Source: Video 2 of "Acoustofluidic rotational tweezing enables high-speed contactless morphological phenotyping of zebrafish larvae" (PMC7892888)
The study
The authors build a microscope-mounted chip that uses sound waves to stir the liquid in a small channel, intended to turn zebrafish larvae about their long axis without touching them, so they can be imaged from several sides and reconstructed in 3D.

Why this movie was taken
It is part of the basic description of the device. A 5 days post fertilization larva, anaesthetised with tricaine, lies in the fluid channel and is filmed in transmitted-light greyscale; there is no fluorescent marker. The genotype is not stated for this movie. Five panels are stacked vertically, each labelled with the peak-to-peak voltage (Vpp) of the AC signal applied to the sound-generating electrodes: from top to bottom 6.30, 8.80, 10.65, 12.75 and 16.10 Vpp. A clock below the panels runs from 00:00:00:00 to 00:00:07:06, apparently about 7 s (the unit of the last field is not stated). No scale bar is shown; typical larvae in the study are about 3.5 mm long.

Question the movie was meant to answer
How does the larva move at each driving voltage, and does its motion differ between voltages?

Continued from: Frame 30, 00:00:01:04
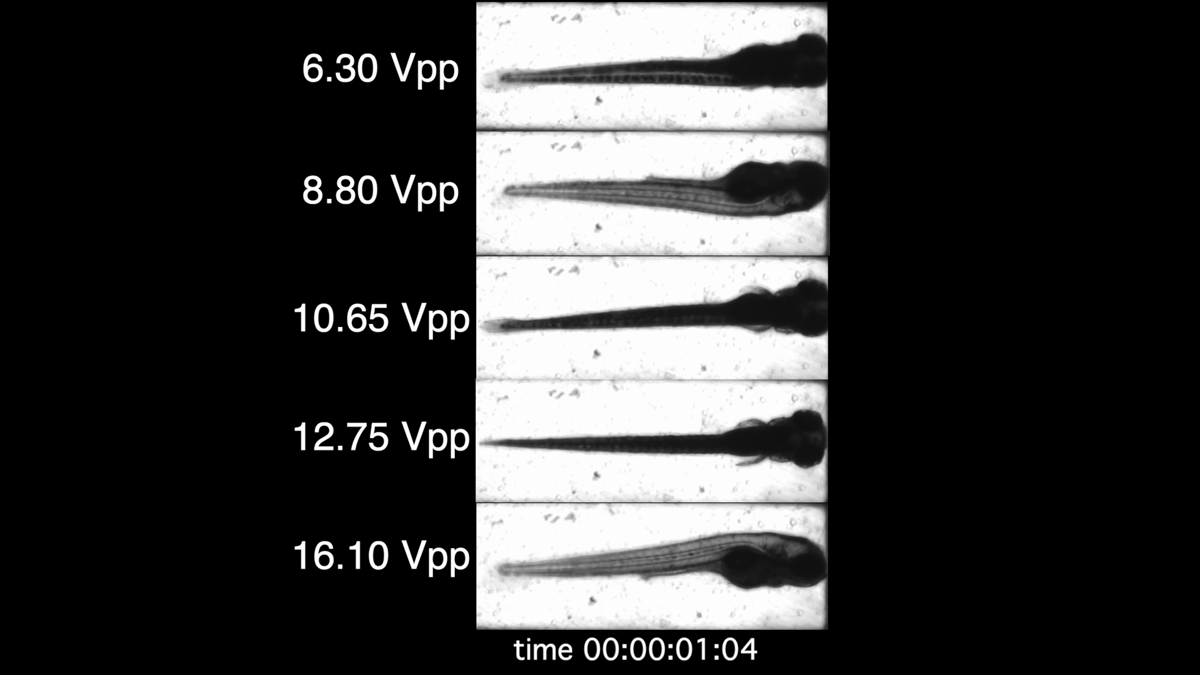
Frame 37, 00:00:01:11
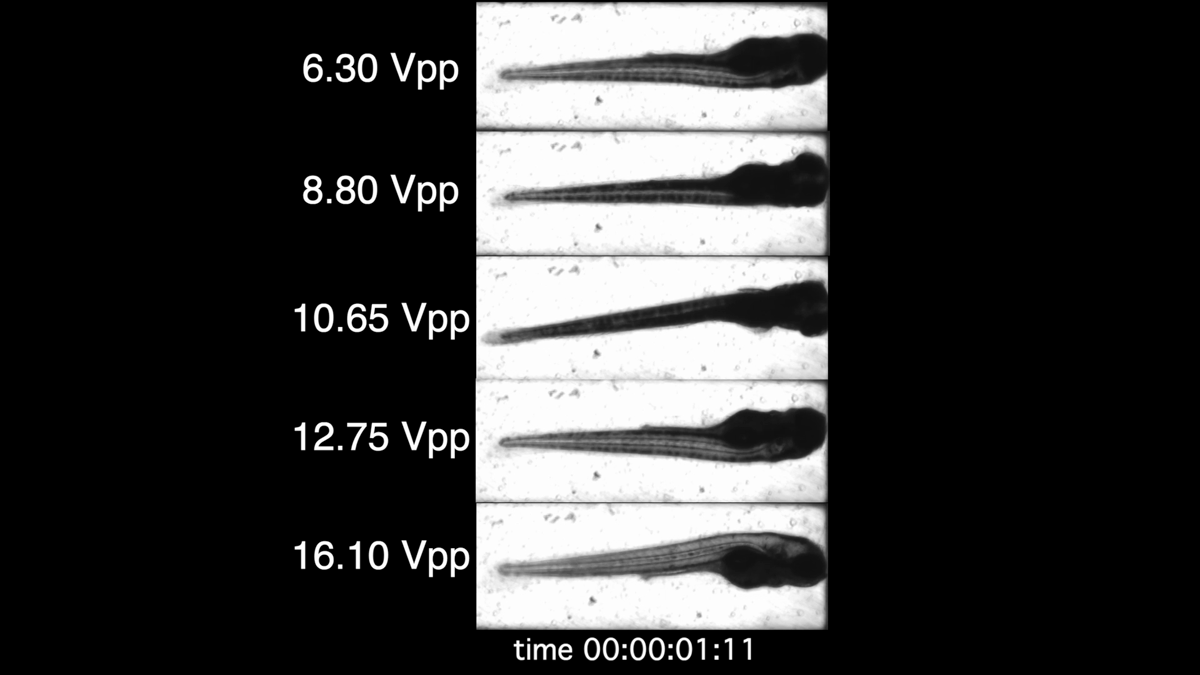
The streaming keeps rolling the larva in the four lower-voltage runs, while at 16.10 Vpp the larva is suddenly motionless in its starting flank view, having just finished its second turn. Its slant is frozen too, although after the first turn the slant relaxed as the roll continued. This suggests a clip held on its last frame rather than a body braked by drag, so the stillness says nothing about the torque.

At 12.75 Vpp the larva rolls from its back view to its opposite flank in about five ticks, then begins to tilt beyond it. It reached that flank about 23 ticks earlier, matching its first full turn and supporting steady periodic rotation. At 10.65 Vpp it passes the probable belly view, its caudal fin narrowing and then widening again. The straight trunk slants most just beyond that view, so the yaw wobble now recurs in a third run. At 8.80 Vpp it leaves the opposite flank and darkens toward the belly view; at 6.30 Vpp that flank emerges, with vent notch and notochord visible.

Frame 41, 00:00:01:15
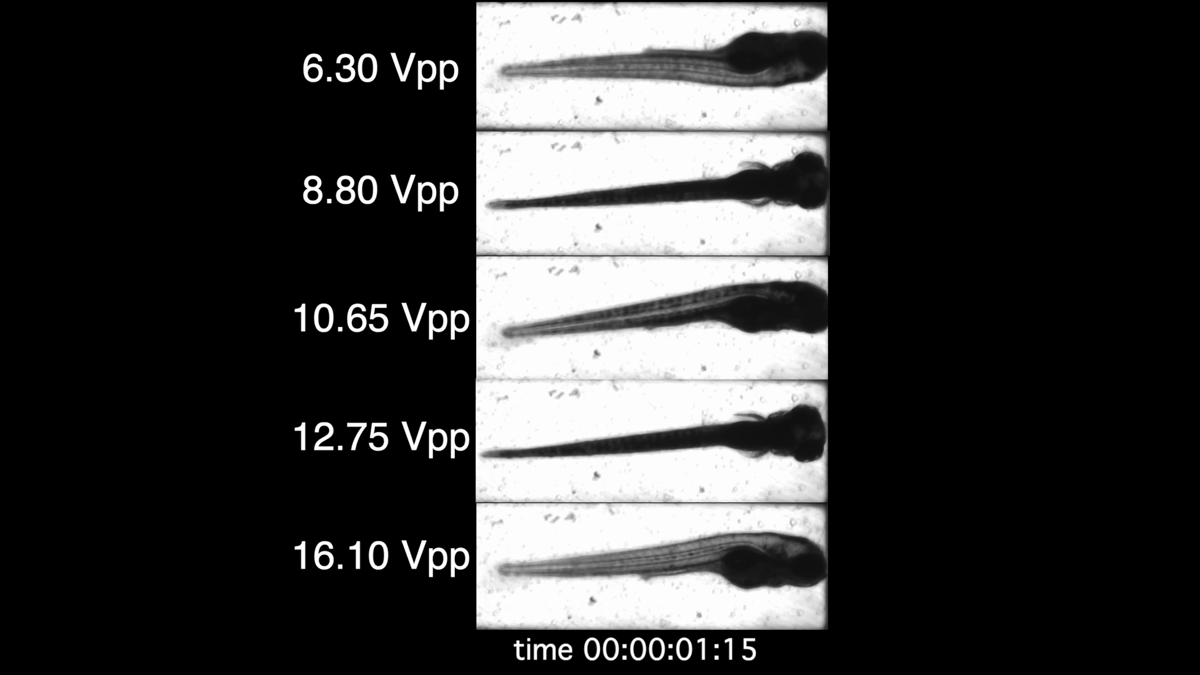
The streaming has now carried even the 6.30 Vpp larva through almost half a turn: its abdomen and vent notch lie in profile on the opposite flank, with notochord and muscle well lit. Half-turns from the starting pose took roughly 8, 11, 20, 28 and just over 40 ticks from highest to lowest voltage. That more than fivefold spread is broadly compatible with torque scaling as voltage squared (6.5-fold expected), given the coarse timing.

The 12.75 and 8.80 Vpp larvae reach nearly the same probable belly view, with pectoral fins exposed, trunk dark and caudal fin narrowed, but 12.75 Vpp is one turn ahead. Its previous belly view was about 23 ticks ago, so the period holds at a third landmark.

At 10.65 Vpp the larva rolls gradually toward its starting flank, muscle brightening and vent emerging while the slant persists. At 16.10 Vpp the larva remains unchanged, still fitting a held last frame.

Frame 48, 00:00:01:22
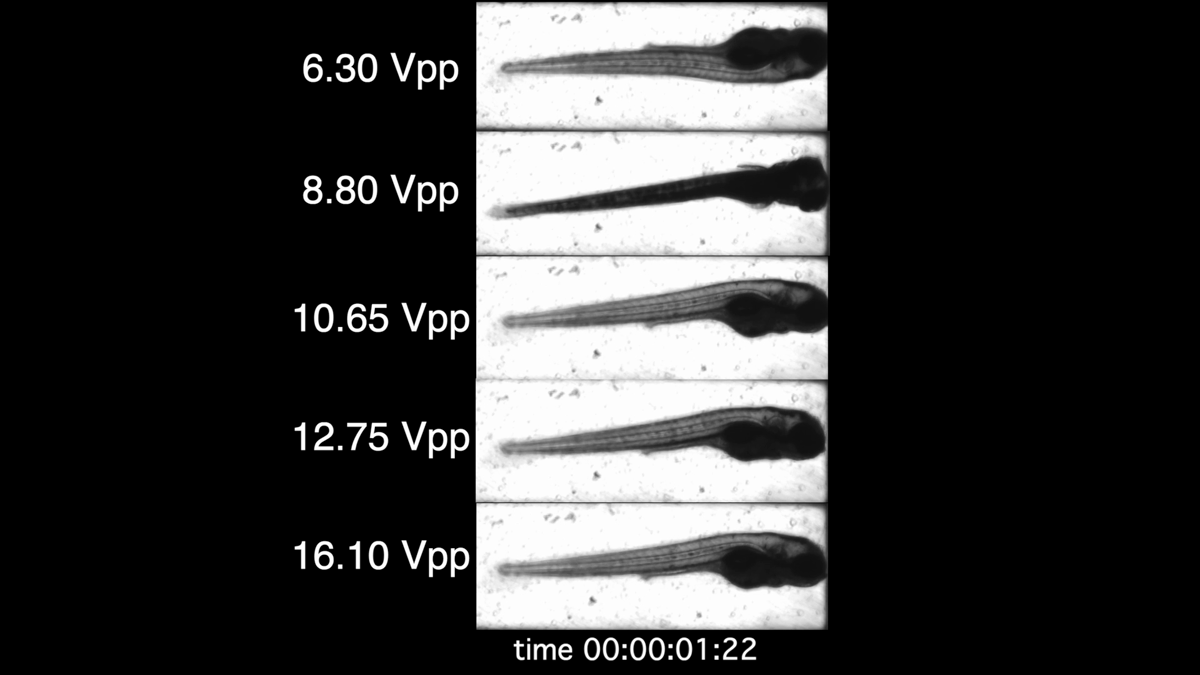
The streaming finishes the first full turn at 10.65 Vpp and the second at 12.75 Vpp, so both larvae show their starting flank, with abdomen and vent in profile, light crossing notochord and muscle, and the slant easing. The 12.75 Vpp larva gets there from its belly view in only about five ticks, making its second turn as long as its first (22-23 ticks). It then barely changes, so I can't yet tell a slow orientation from a held last frame.

The first turn at 10.65 Vpp took about 47 ticks, twice that at 12.75 Vpp, whereas torque following voltage squared alone predicts 1.4-fold. This weakens my simple squared reading. An opposing torque at some orientations, perhaps from uneven buoyancy, may cost more time as the drive weakens: at 10.65 Vpp the half turn through the belly view took about 27 ticks against 20 through the back view, while at 12.75 Vpp both halves take 11-12.

At 8.80 Vpp the larva moves slowly through its belly view, then tilts, the caudal fin widening and the slant growing. At 6.30 Vpp it crosses the opposite flank with little visible change.

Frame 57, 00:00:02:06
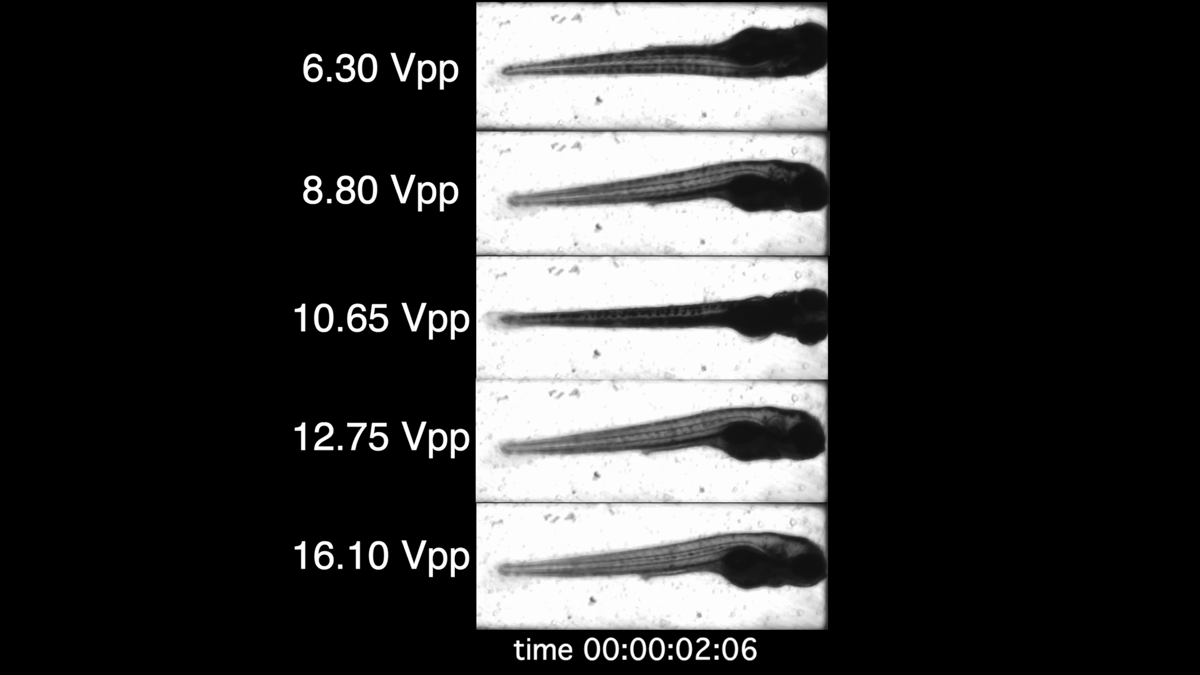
The streaming has almost completed the first turn at 8.80 Vpp. As the larva rolls from its probable belly view, notochord and muscle emerge, the abdomen and vent notch return toward their starting profile, and the slant begins to ease. Yaw tied to roll angle thus recurs in a fourth run.

At 10.65 Vpp the larva leaves its starting flank, its dorsal melanophore rows moving inward until both eyes flank the midline, so after about nine ticks it is close to a second back view. At 6.30 Vpp it changes little around the opposite flank, then darkens and tilts toward the belly view.

The 12.75 Vpp larva is unchanged, slant included, though it rolled on from this pose after its first turn, so this is probably a held last frame.

The 8.80 Vpp turn is still unfinished after 56 ticks, against about 47 for the first turn at 10.65 Vpp. It is already at least 1.2 times as long, compared with the 1.46-fold predicted by voltage squared, but the ratio cannot be judged until the starting flank returns.

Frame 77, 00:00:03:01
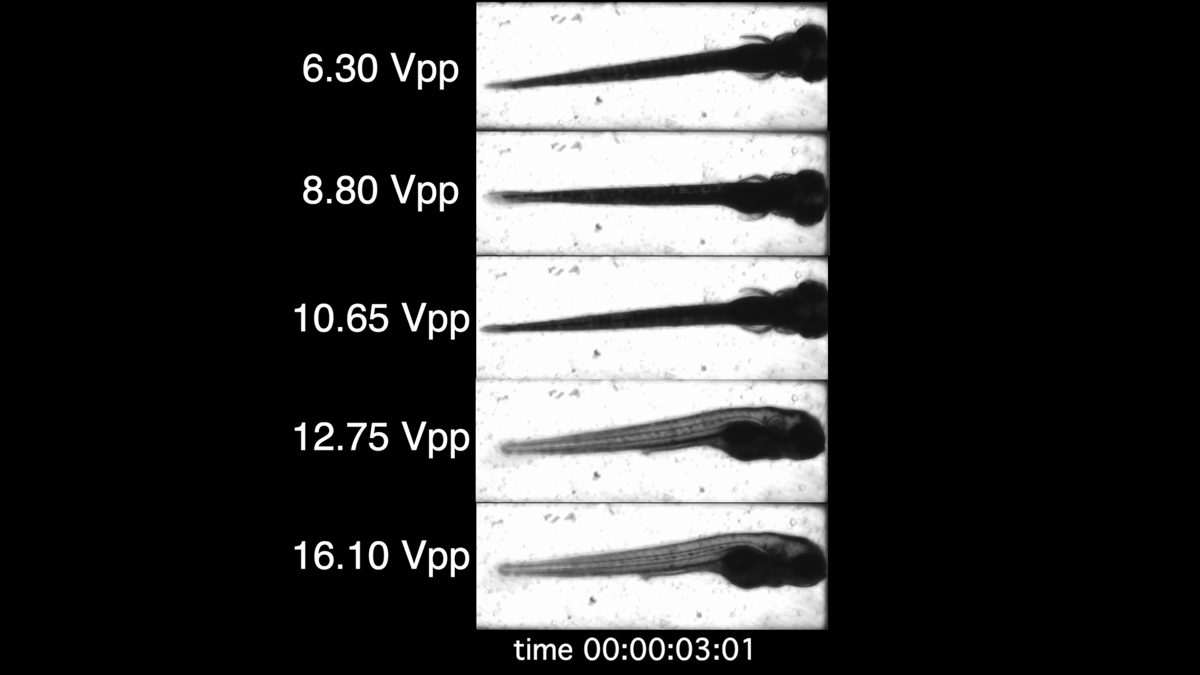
The streaming finishes the first turn at 8.80 Vpp and rolls the larva into a second: its starting flank returns at about 62 ticks, with vent and notochord in profile, and about 14 ticks later the larva is entering its back view, as it did the same time after the clip began. Its speed at this orientation is thus the same in both turns.

At 10.65 Vpp the larva passes its second opposite-flank view to its second probable belly view, each about 46 ticks after the first, so the period repeats. At 6.30 Vpp it reaches that belly view for the first time, nearly matching 10.65 Vpp one turn behind. It slants too, by about 6-7 degrees, so the yaw recurs in all five runs; the 8.80 Vpp back view is almost level.

The 62-tick turn makes the 8.80 to 10.65 Vpp ratio about 1.35, near the squared prediction of 1.46. The large 10.65 to 12.75 Vpp gap remains unexplained. The two highest-voltage panels stay frozen, consistent with held frames.

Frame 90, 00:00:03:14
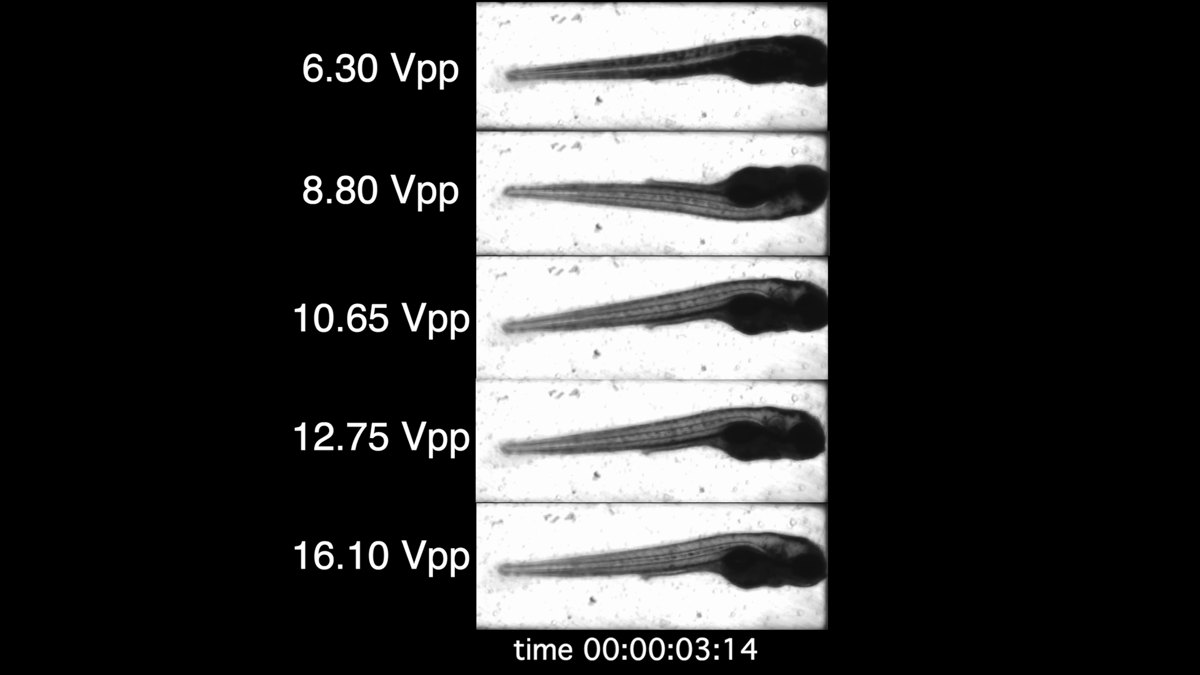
The streaming almost completes the second turn at 10.65 Vpp: the larva leaves its belly view, and its abdomen, vent notch and notochord return nearly to profile on the starting flank. It passed this same pose about 46 ticks earlier, so the second turn keeps the period of the first. The gap to 12.75 Vpp is therefore still nearly twofold and unexplained.

At 8.80 Vpp the larva turns through its back view, then sweeps quickly to its opposite flank. It last showed that flank roughly 62 ticks earlier, so its period repeats. The quarter turn from back view to opposite flank is its fastest, about 10-12 ticks against nearly 16 for an even roll, whereas in its first turn the half through the belly view took longer than the half through the back view (about 34 against 28 ticks). One fast and one slow arc per turn is what a single restoring torque from gravity and buoyancy would give. In a companion recording from the same study, a larva left without sound rolls slowly past this opposite flank and settles between it and the belly view, so such a preferred resting orientation probably exists here too.

At 6.30 Vpp the larva keeps pace with 10.65 Vpp off the belly view, then falls behind just short of its starting flank, with notochord only partly clear and the slant already easing. The two highest-voltage panels remain frozen.

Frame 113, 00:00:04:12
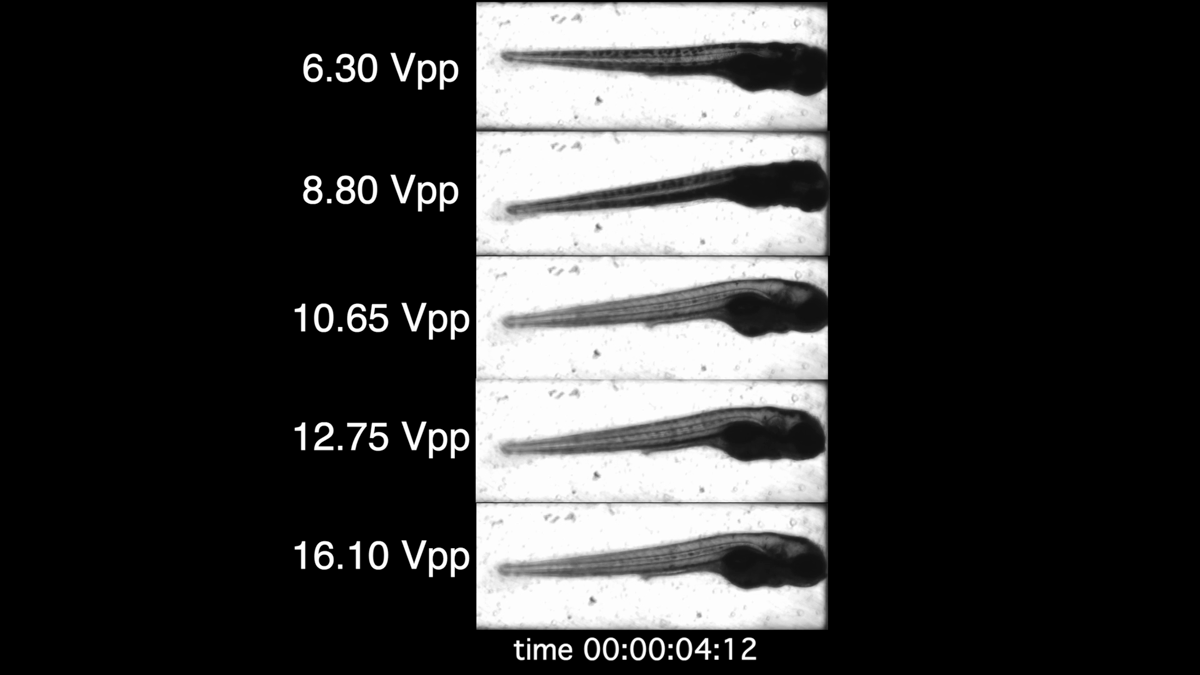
The streaming finishes the first turn at 6.30 Vpp: the larva reaches its starting flank at about 100 ticks, with abdomen, vent notch and notochord in profile, before the trunk darkens and the dorsal melanophore rows move inward. Its body levels as it passes this view, so the yaw keeps tracking roll angle. That turn is about seven times as long as at 16.10 Vpp, close to the 6.5-fold voltage-squared prediction, although the steps between neighbouring voltages remain uneven. The larva seems to linger at each flank partly because a side view changes little with small rolls. The clearer unevenness is between halves: about 43 ticks through the back view and about 58 through the belly view. One slow half per turn fits a gravity and buoyancy torque that helps the weak drive on one side and opposes it on the other.

At 8.80 Vpp the larva rolls from its opposite flank to its second probable belly view, both pectoral fins exposed, about 63 ticks after the first. It then tilts beyond, its caudal fin widening and slant steepening as before.

At 10.65 Vpp the larva settles into its starting flank view and then stays unchanged for some 20 ticks. It had rolled on from there after its first turn, so this is probably another held frame.

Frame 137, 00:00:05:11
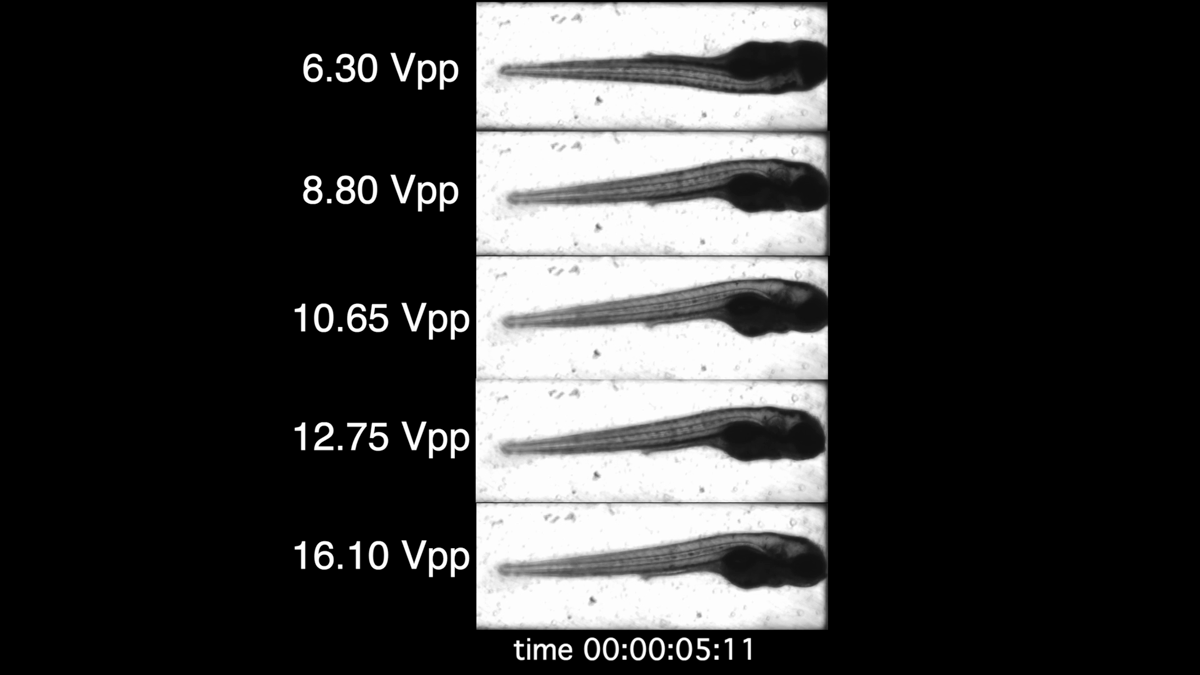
The streaming brings the 8.80 Vpp larva close to the end of its second turn and carries the 6.30 Vpp larva through the first half of its second. At 6.30 Vpp the larva rolls into its back view with both pectoral fins exposed and caudal fin edge-on, about 22-24 ticks after its starting flank, then turns faster to its opposite flank, where the vent notch, notochord and muscle reappear. It last reached that flank about 96 ticks earlier, so even the weakest drive sustains a repeating roll with no swimming bend. The quicker sweep from back view to opposite flank matches the fast arc seen at 8.80 Vpp.

At 8.80 Vpp the larva rolls from beyond its belly view nearly to its starting flank. It held this pose about 62 ticks earlier, so the second turn keeps the period of the first. It then stays unchanged for 16 ticks, slant included, although after its first turn it had rolled on. This is probably another held frame: four runs now end after about two turns, so the clips were probably trimmed there, and their stillness carries no physiological meaning.

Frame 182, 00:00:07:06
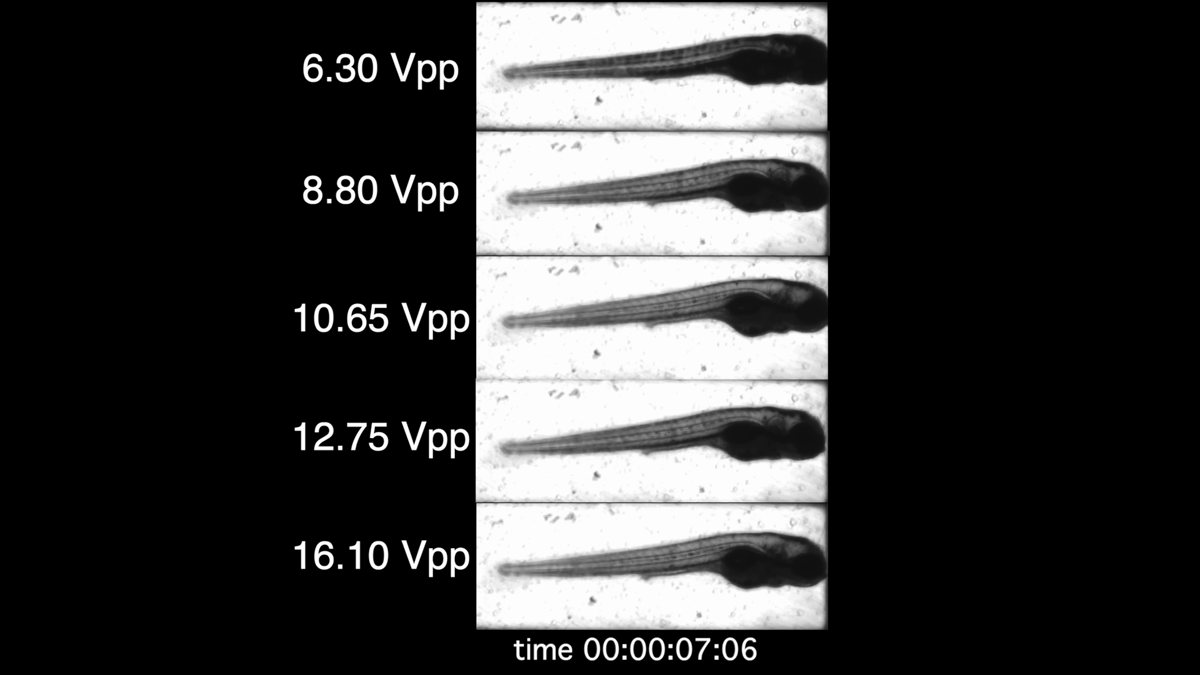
The streaming carries the 6.30 Vpp larva through most of the last half of its second turn. It passes its opposite flank, then rolls to its probable belly view, where the trunk is dark, both pectoral fins show and the caudal fin is edge-on. That view returns about 90 ticks after the first, somewhat sooner than its 100-tick first turn. The fin then widens, and notochord and vent notch re-emerge as the starting flank approaches. The trunk is still partly dark and slanted, so the larva is at this moment just short of a second full turn. The other four larvae remain held.

Across the runs, voltage changes mainly how fast the larva rolls: about 0.6 s per turn at the highest and 3.6-4.0 s at the lowest, if playback is real time. The path, wobble and lack of swimming bends are shared, fitting passive rotation. Because roll speed varies with orientation, at least at the three lower voltages, equal time steps would not give equal viewing angles for 3D reconstruction.

